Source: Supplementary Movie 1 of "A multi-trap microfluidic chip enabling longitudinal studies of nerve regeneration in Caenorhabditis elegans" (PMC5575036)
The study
The authors built a single-layer PDMS chip with 20 tapered channels that hold C. elegans for laser cutting of single axons, house the worms for 24 h, then hold them again for imaging. They use it to study regrowth of two touch receptor neurons, ALM (near mid-body) and PLM (near the tail), in Wnt/Frizzled mutants.

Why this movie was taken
It is part of testing how well the channels immobilize worms. It shows the tail region of one living worm trapped on the chip without the anesthetic levamisole; a companion movie uses 0.625 mM levamisole. The neuron of interest is PLM. The study's strains express GFP in the six touch receptor neurons (mec-4::gfp); the exact strain and stage filmed here are not stated. Single panel, grayscale: the first frame is fluorescence (GFP bright on dark), the last is transmitted light. The supplement calls it real-time; no clock or scale bar is visible in the frames supplied.

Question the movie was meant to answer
How still are the tail region and the PLM axon when the worm is held by the channel without anesthetic?

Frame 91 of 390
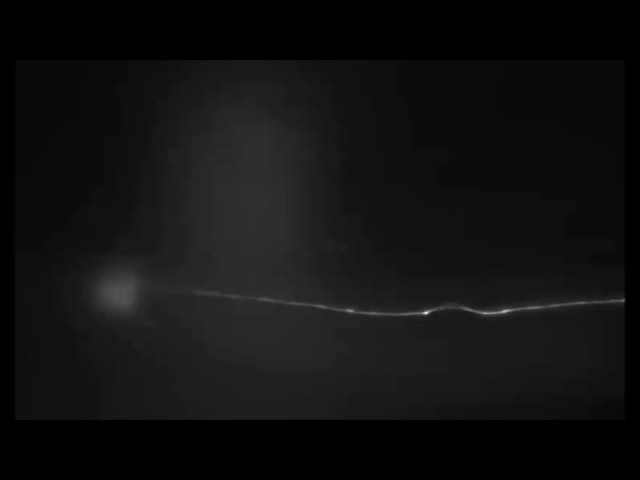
The tail of this living worm is held only by the channel walls, so its body-wall muscles are free to contract. Levamisole, an agonist of muscle acetylcholine receptors, would instead lock them in sustained contraction.

PLM is a gentle-touch neuron. From other work, its soma sits in the tail and sends a long axon forward within the lateral epidermis, anchored toward the cuticle and stiffened by bundled microtubules. Touch opens MEC-4 channels along it, and the neuron drives forward escape. Because the axon is tethered to the body wall, it should travel and bend with it, so the GFP-filled axon can report how much the trapped tail still moves.

Here a soma, most likely PLM's, is a diffuse glow, while its axon emerges into sharp focus farther toward the head; soma and axon therefore lie at different depths. The axon looks continuous, with no cut visible. It curves gently except for one short arched kink flanked by brighter points. That kink is probably slack from local shortening or compression of the body, though a fixed irregularity in its course is possible; the bright points could be varicosities or stretches tilted in depth. One frame cannot show whether the tail is still.

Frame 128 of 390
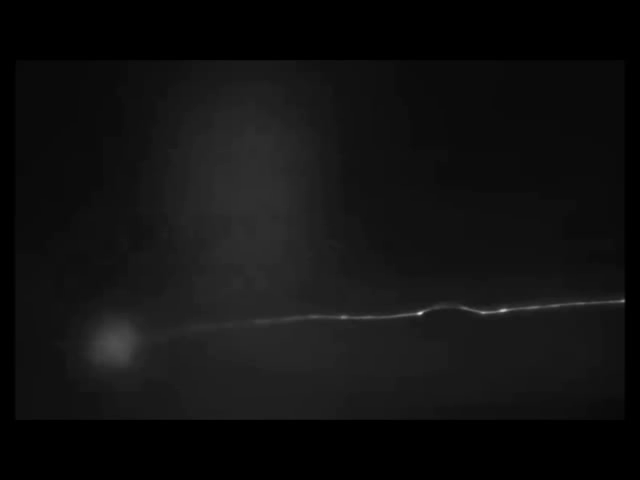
The worm is swinging its tail toward one side while the body farther forward stays held, so the channel alone does not immobilize the tail. The PLM soma shifts sideways by about one and a quarter times the width of its glow at half brightness, and the shift grows from each camera image to the next. Each image is repeated for about ten movie frames, so the apparent stops between shifts need not be pauses by the worm. The axon near the soma pivots from one slope through level to the opposite slope, while its headward end barely moves, ruling out whole-field drift.

Active bending is the likeliest cause: body-wall muscle shortens on one side as the opposite side relaxes, and the axon is carried along with the epidermis. Passive recoil or flow in the channel remains possible. The axon near the soma also blurs where it moves most, either because the tail sweeps during the exposure or because it tilts or rolls in depth; its dimming need not mean loss of GFP.

The kink persists with only slight widening, which favours a fixed irregularity or stable slack over a transient response to tail bending. The axon still looks continuous.

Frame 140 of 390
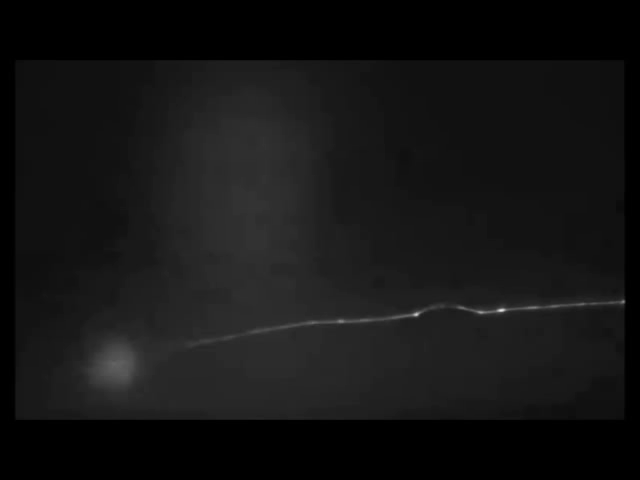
The worm bends its tail further in the same direction. The PLM soma moves sideways by about half its width in a single step between two camera images; whether it then stops cannot be seen, because the second image is only repeated. The axon near the soma steepens while its headward end hardly moves, so the bend remains concentrated toward the tail. The body-wall muscle on that side has probably shortened further, although elastic or fluid forces could also have carried the tail this far.

The axon becomes sharp again closer to the soma. Either the tail was moving less during this exposure or this stretch has returned toward the focal plane; both readings mean its earlier dimming was not GFP loss. The soma remains diffuse, so it still lies at another depth.

The kink keeps its shape and shifts only slightly tailward with its neighbouring bright points, again favouring a stable feature of the axon.

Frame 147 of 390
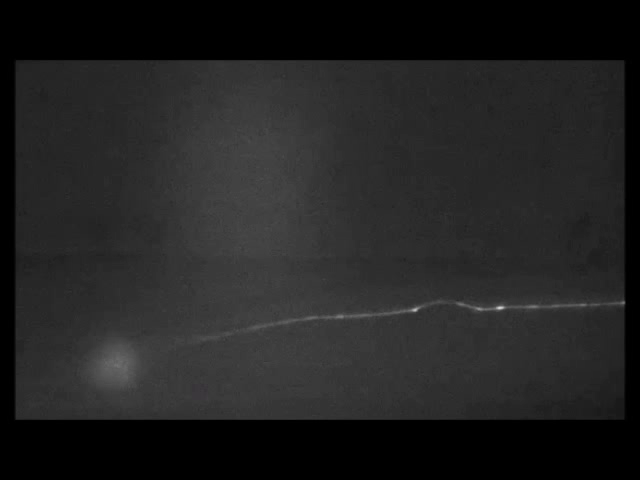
The worm now adjusts the curve of its body just ahead of the tail, while the tail keeps its bent position. The PLM soma stays in place, but the axon ahead of it, including the kink, shifts by about a tenth of a soma width, away from the side toward which the tail swung. The axon's headward end moves slightly the other way, so this is a shallow bowing rather than drift of the worm or stage. Body-wall muscle on the tail's side probably shortened a little farther forward; passive settling or a small roll could do the same.

The axon next to the soma looks softer only because the background has become brighter and grainier; where it can be measured, its width has not changed. The faint channel wall now showing through suggests that the added light is transmitted illumination and not more GFP. The kink and its bright points move together without changing shape, as expected if they are fixed features carried by the epidermis. The tail has kept its place since the previous image, yet the body ahead of it is not completely still.

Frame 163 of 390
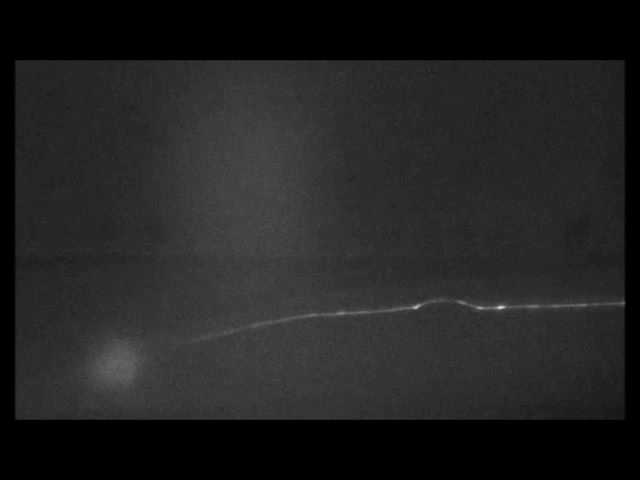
The worm makes another small postural adjustment just ahead of its tail. The axon stretch between the PLM soma and the kink shifts by less than a tenth of a soma width, in the same direction as the previous bowing. The soma and the axon's headward end hardly move, so the body bows slightly more between two nearly stationary regions, and drift of the whole worm is again unlikely.

Body-wall muscle on the tail's side probably added a little tension, but passive settling against the channel wall would look the same at this amplitude. With only one new camera image here, the movie cannot say whether the shift was quick or gradual.

The shift is largest on the tailward side of the kink and almost gone on its headward side, so the kink tilts slightly while keeping its arched form. That fits an axon carried by gently bending epidermis. The residual motion is far smaller than the earlier tail swing, but without levamisole the worm is still moving.

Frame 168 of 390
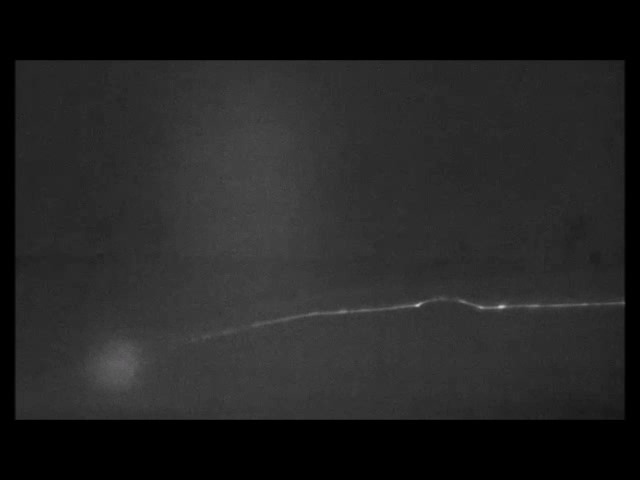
The worm bows its body slightly further just ahead of the tail. The axon on the tailward side of the kink moves by roughly a twentieth of a soma width, in the same direction as the previous two adjustments. The PLM soma and the axon's headward end stay nearly in place, so the tail swing has not resumed and the whole worm is not drifting.

Three small shifts in one direction over successive images, with no reversal, look less like alternating locomotor bending than a held posture being tightened by body-wall muscle, or the body creeping passively against the channel wall. Motion this small cannot separate the two.

The axon's last visible stretch toward the soma fades a little more, probably through slight tilt in depth. The kink rides along with its shape intact, as expected for an axon carried by the epidermis.

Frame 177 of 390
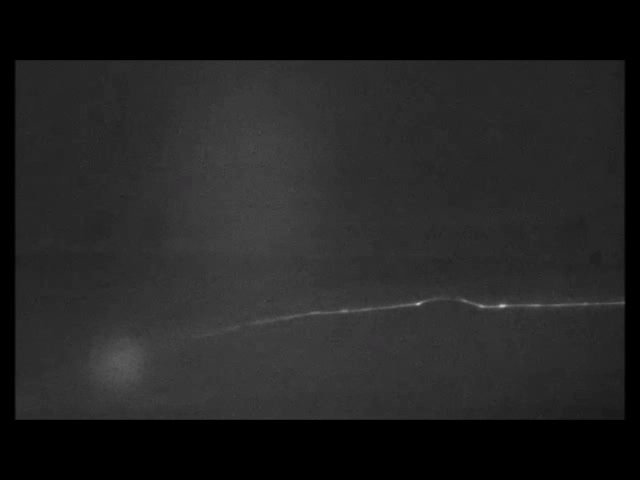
The worm eases its tail back slightly, partly undoing the earlier swing. Between two successive images the PLM soma moves toward the body's midline by less than a tenth of its width and by a similar distance toward the head. The nearby axon flattens, while the kink barely shifts and the headward end stays put, so only the tail region moved.

Body-wall muscle on the bent side probably relaxed a little, or the opposite side pulled. A simple pivot back toward straight would not carry the soma headward, so slight shortening of the tail or a tilt in depth is probably involved too. The soma dims and spreads slightly, consistent with tilt.

This first reversal weakens the idea that the worm is only tightening or creeping in one direction. The faint spot in the axon was already weakly visible and need not be a break.

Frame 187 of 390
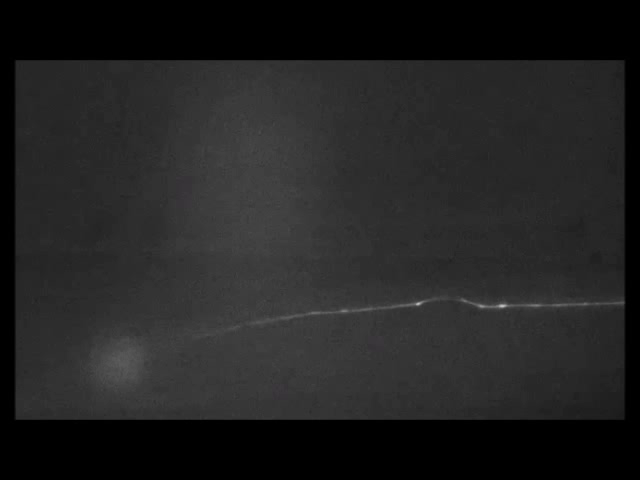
Nothing new can be said about the worm here: the movie repeats one camera image across this interval. The unchanged PLM soma, axon and kink are therefore not evidence that the tail held still, nor that body-wall muscle reached steady tone. The slightly eased tail posture is simply the last one recorded.

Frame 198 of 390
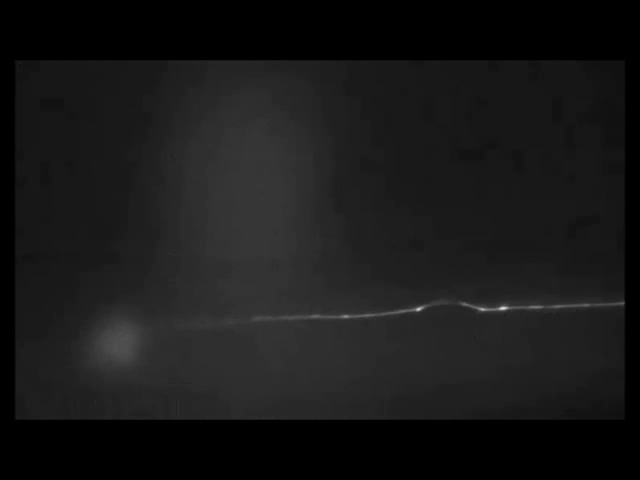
The worm unbends its tail by much more than before. Over two successive images, the axon just tailward of the kink first shifts slightly while the PLM soma hardly moves. The soma then moves back by a little under half its width, and the nearby axon flattens almost to level. The kink moves the other way by roughly a tenth of a soma width, undoing part of the earlier bowing, while the headward end barely moves, again excluding drift.

The stretch tailward of the kink now curves slightly in the opposite sense. Simple relaxation toward straight need not do that, so body-wall muscle on the opposite side probably contracted, although channel walls could also impose this shape.

The axon near the soma blurs over a longer stretch, from tilt or roll or from sweeping during the exposure, and the kink keeps its shape. The small easing of the tail seen before was probably the start of this return swing.

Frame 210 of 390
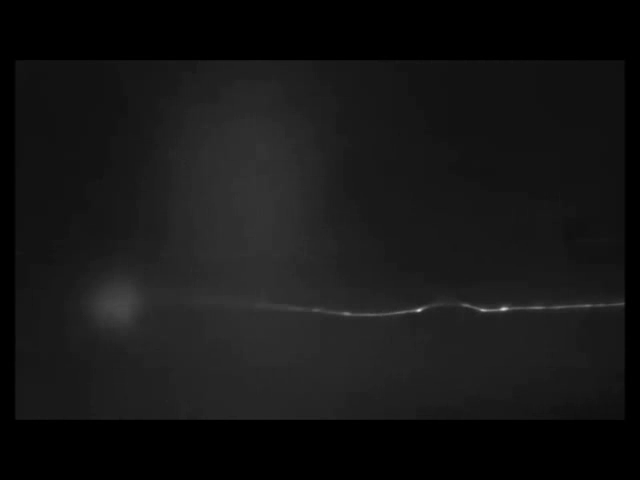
The worm swings its tail further back, undoing most of the original bend. In one step between images the PLM soma moves sideways by nearly its full width, the largest displacement so far between successive images. The axon near it tilts past level, toward the slope it had before the first swing. The kink moves hardly at all and the headward end stays put, so the body hinges just tailward of the kink.

There the axon now forms a clear trough, strengthening the reverse curve. Passive relaxation toward straight should not deepen a curve, so body-wall muscle on the return side is probably contracting while the opposite side lengthens. This looks more like alternating bending than posture settling, although the channel walls may set where the body hinges.

The axon blurs farther headward from the soma. Fast sweep during the exposure could do this, as could renewed tilt or roll; lower overall illumination also contributes to the dimming. The axon still looks continuous. Without levamisole, the channel holds the forward region while the tail still sweeps.

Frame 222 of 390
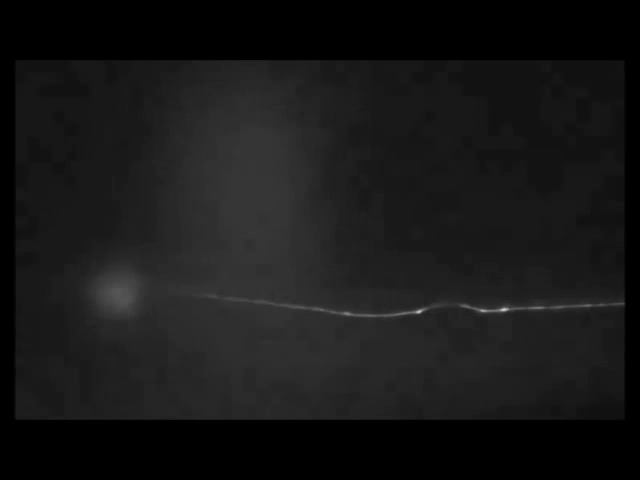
The worm carries its tail a little further in the return direction, bringing the PLM soma back to the sideways position it had before the first swing. The soma moves by about a quarter of its width, much less than in the previous step. The nearby axon steepens, while the kink and headward end stay put, so the hinge remains just tailward of the kink and the forward body is still held.

The trough there deepens slightly, which again suggests contraction of body-wall muscle on the return side, though a passive push from the channel wall could add to it. The smaller step may mean the bend is nearing its limit.

The axon becomes sharp again along a long stretch toward the soma. The slower tail may have smeared it less during this exposure, or this part may have tilted back; refocusing is less likely, because the headward axon stays equally sharp. The recovered stretch is continuous, so neither GFP loss nor a break explains the earlier dimming.

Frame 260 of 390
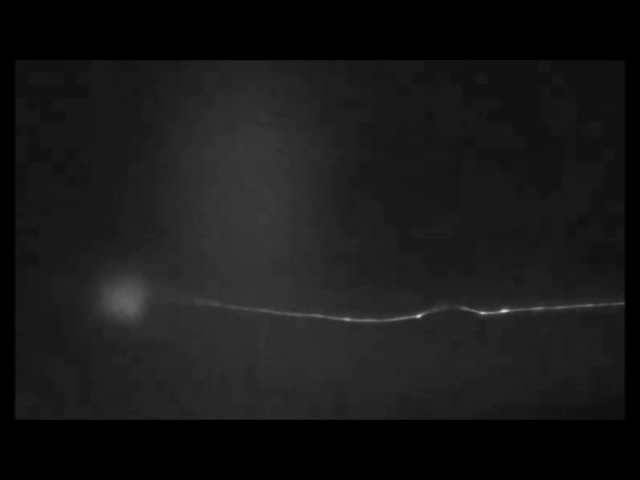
The worm stops its return swing, then shifts the body ahead of the tail. Over three successive images, with a small first step and a larger second one, the PLM soma, nearby axon and kink all move by about a tenth of a soma width toward the side of the original tail swing. The axon's headward end stays fixed, so this is not drift. Because the slope near the soma hardly changes, the tail segment is carried along rather than swinging separately, and the hinge now extends headward of the kink.

Body-wall muscle probably contracted farther forward, although passive settling in the channel could do the same. The soma also moves headward by a similar distance, still doing so in the last image, while the axon's bright points do not; this suggests local shortening or tilt near the tail. The soma brightens and narrows slightly, which favours some change in depth.

The trough and kink keep their shapes. The channel's hold reaches less far tailward than the earlier hinge suggested.

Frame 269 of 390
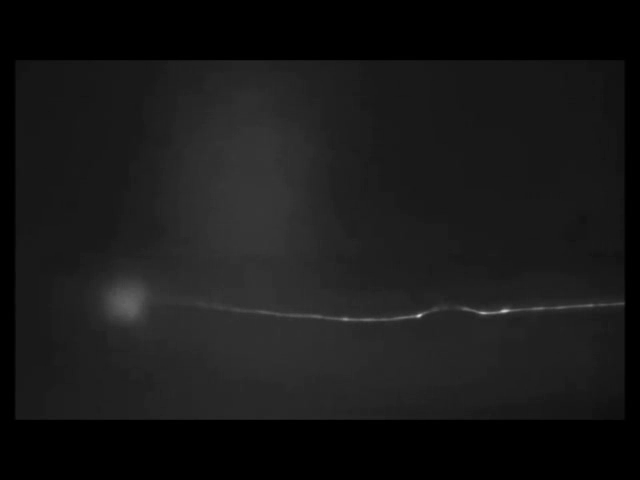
The worm eases its tail slightly out of the return bend. The PLM soma moves by about a twentieth of its width toward the side of the original swing, and slightly headward, in one step between images. The nearby axon flattens a little and the trough becomes marginally shallower, while the kink and headward end stay fixed.

Body-wall muscle on the return side has probably relaxed a little, though a weak pull from the opposite side or elastic recoil would look the same at this size. The axon nearest the soma fades over the same period, which together with the headward shift suggests a small tilt in depth or local shortening.

This time the bending is confined tailward of the kink, whereas the previous shift also carried the kink. The hinge therefore varies, probably with where muscle tension changes, and is not set by the channel walls alone.

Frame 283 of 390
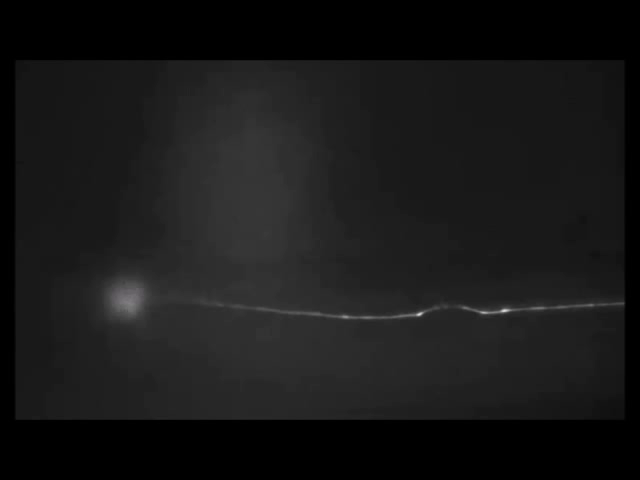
The worm reverses its last two small shifts in part, nudging its tail back in the return direction. In one step between images the PLM soma moves sideways by about a twentieth of its width. The axon's trough moves the same way by nearly as much and the tailward foot of the kink by about half as much. The kink's headward side stays almost fixed, so the body hinges at the kink and the worm is not drifting.

Body-wall muscle on the return side probably regained some tension, or the opposite side let go; elastic recoil in the channel could look the same. The soma brightens and looks more compact while the background hardly changes, so the tail probably tilted or rolled slightly toward the focal plane; the soma has not necessarily gained GFP.

Such back-and-forth shifts argue against steady settling in the channel. They are much smaller than the earlier swings, but without levamisole the tail still moves both sideways and probably in depth.

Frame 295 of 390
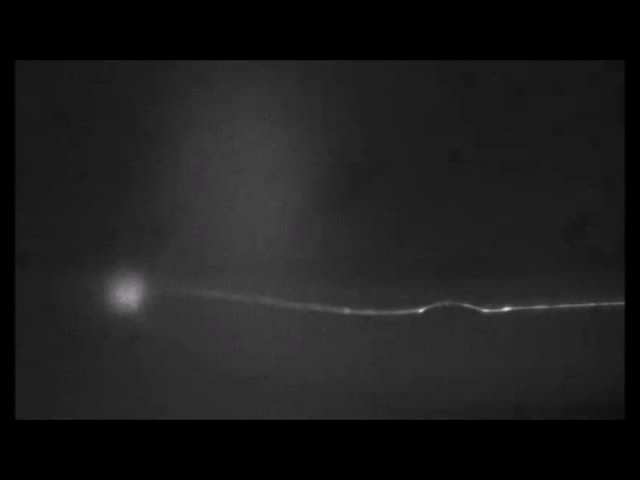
The worm shifts the body ahead of its tail back in the return direction. In one step between images, the PLM soma and the trough of the axon move together by about a seventh of a soma width. The stretch between them moves further, by about a fifth, so this segment also bows a little and is not simply carried along. The kink moves the same way but less, tapering to almost nothing at the axon's headward end, so this is not whole-field drift. The hinge again lies headward of the kink, reversing the earlier shift of this kind.

Body-wall muscle farther forward probably changed its tension, although a slip against the channel wall could look the same. The axon between soma and trough broadens and blurs while the stretch farther headward stays sharp, as expected either if the moving segment swept during the exposure or if it tilted out of focus. The soma becomes brighter by more than the background does and also narrower, so it probably moved closer to the focal plane. The kink keeps its shape.

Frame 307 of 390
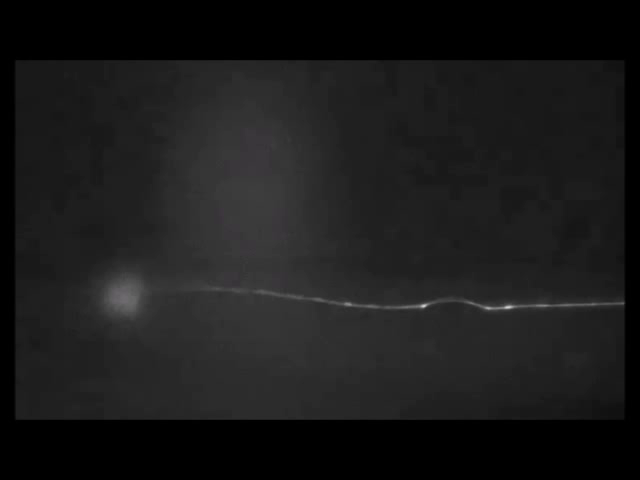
The worm keeps reshaping the region ahead of its tail, now with the soma and the axon moving in opposite directions. The PLM soma shifts by less than a tenth of its width toward the side of the original swing, while the axon between soma and kink moves the other way by about a fifth of a soma width, continuing its previous movement. The shift tapers across the kink and vanishes at the headward end, so the body flexed rather than drifted. The trough shallows and the axon nearest the soma now arches, as expected if body-wall muscle on the original-swing side shortened again, although elastic recoil or slip against the channel wall could also do this.

Part of the same stretch of axon sharpens while the soma becomes more diffuse, so the tail probably rolled or curved in depth. The soma also moves slightly tailward and the kink slightly headward, which could reflect reduced foreshortening or local lengthening. The soma's dimming, with its wider glow, fits defocus and need not mean GFP loss. The recovered axon is continuous.

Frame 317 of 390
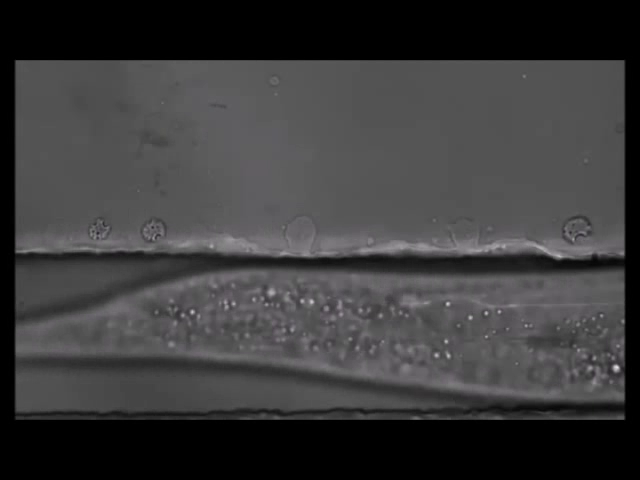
The worm bends its tail again toward the side of the original swing, between the first two transmitted-light images. The tail outline shifts by roughly a third of the PLM soma's earlier width, nearby granules (probably in the intestine) move much less, and the body farther headward and the channel walls stay put, so this is bending, not drift.

Transmitted light now reveals why the tail is free: the tapering tail has clearance on both sides, while the wider body fills the channel. The flank on the outside of the bend lies along its wall well tailward of the kink, but the opposite flank meets its wall only headward of it. That helps explain hinging near the kink. With no wall touching the visible tail, active muscle contraction becomes likelier than a direct wall push there, though elastic recoil or flow remains possible.

The PLM soma is lost against the brighter light, but the headward axon and its kink remain faintly visible. The body outline beside the kink is smooth, which weakens my first idea of local body shortening or compression; a fixed irregularity fits better.

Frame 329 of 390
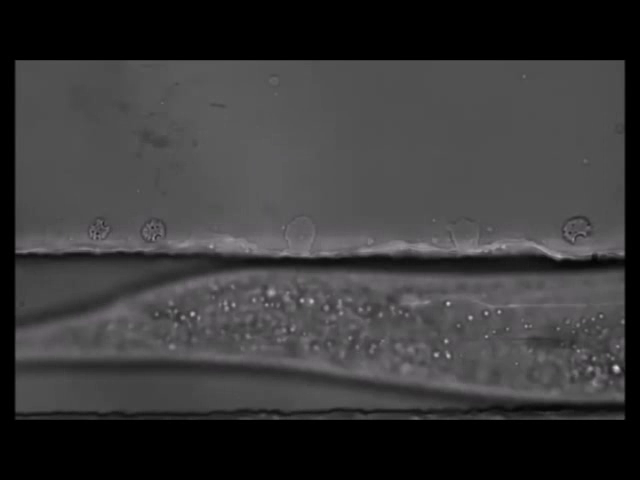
The worm bends its tail a little further toward the side of the original swing. At the tapering end both flanks shift together by roughly a tenth of the tail's local width, with no sign of unequal movement that would suggest roll. The nearest granules move only slightly, and the PLM axon's visible headward stretch and kink stay put with the channel walls. The bend therefore lies mostly tailward of the granules.

Body-wall muscle on the inner side has probably shortened further, although elastic recoil or flow could produce a shift this small.

The outer flank still lies along the wall well tailward of the kink. That one-sided support could act as a fulcrum, while clearance on the inner side leaves room to bend without levamisole.

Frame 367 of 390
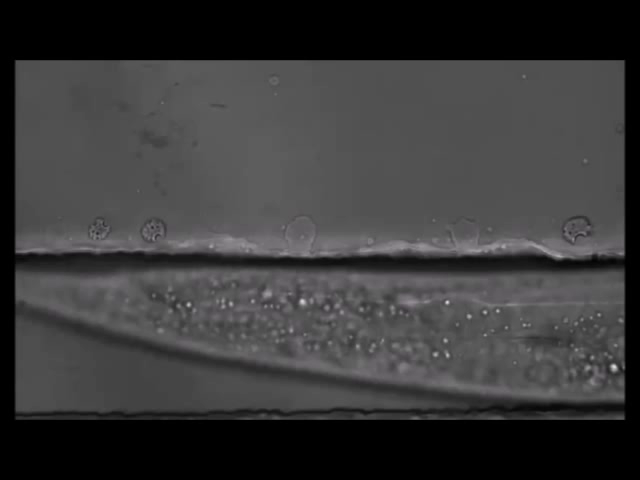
The worm throws its tail back in the return direction and lays it along the channel wall that had supported the outer flank of the previous bend. Over two successive images the tapering end moves sideways by a little more than its local width; in the third image it has not moved further. The nearest granules shift only slightly the same way, while the PLM axon's headward stretch and kink hardly move, so the hinge lies well tailward of the kink.

The tail's midline passes beyond straight into a slight opposite curve, which recoil alone would not readily explain. Body-wall muscle on the return side therefore probably contracted as the opposite side relaxed, although flow could assist. The final stillness, this time seen across two separate images, may reflect held muscle tone or the wall stopping the tail.

The tail had room on the inner side of its last bend; it has now used the clearance on the other side too. Without levamisole, the channel holds the visible headward axon well but still permits large tail swings.

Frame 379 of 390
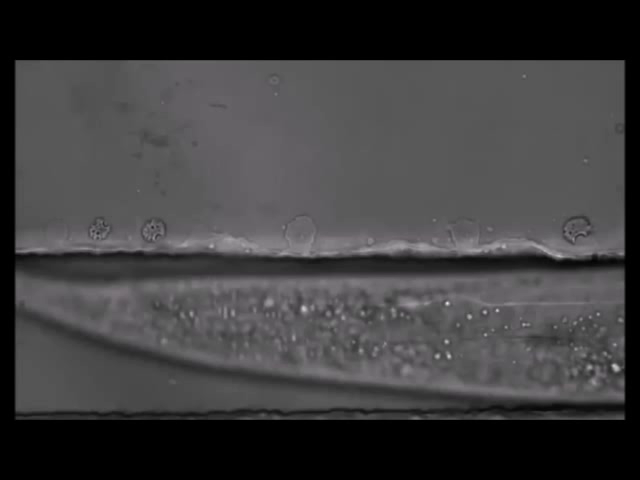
The worm pulls the body region just ahead of its tail tip off the channel wall it was lying against. Granules near the tail shift toward the side of the original swing by about a tenth of the local body width, and slightly headward. The shift fades toward the PLM axon's kink, while the headward axon stays put, so the worm flexed rather than drifted.

The visible tapering end moves less than the granule region and remains turned toward the wall. The tail therefore bows more strongly instead of simply reversing its swing. Body-wall muscle probably contracted or relaxed unequally along the tail, although a tip caught at the wall or released elastic strain could also produce this shape. The granules near the tail are drawn out sideways, along their direction of travel, while those farther forward stay round; this shows that the body was still moving during the exposure and needs no tilt or roll.

The wall contact was temporary, so it did not amount to lasting restraint. Without levamisole, the forward axon remains steady while the tail still repositions.

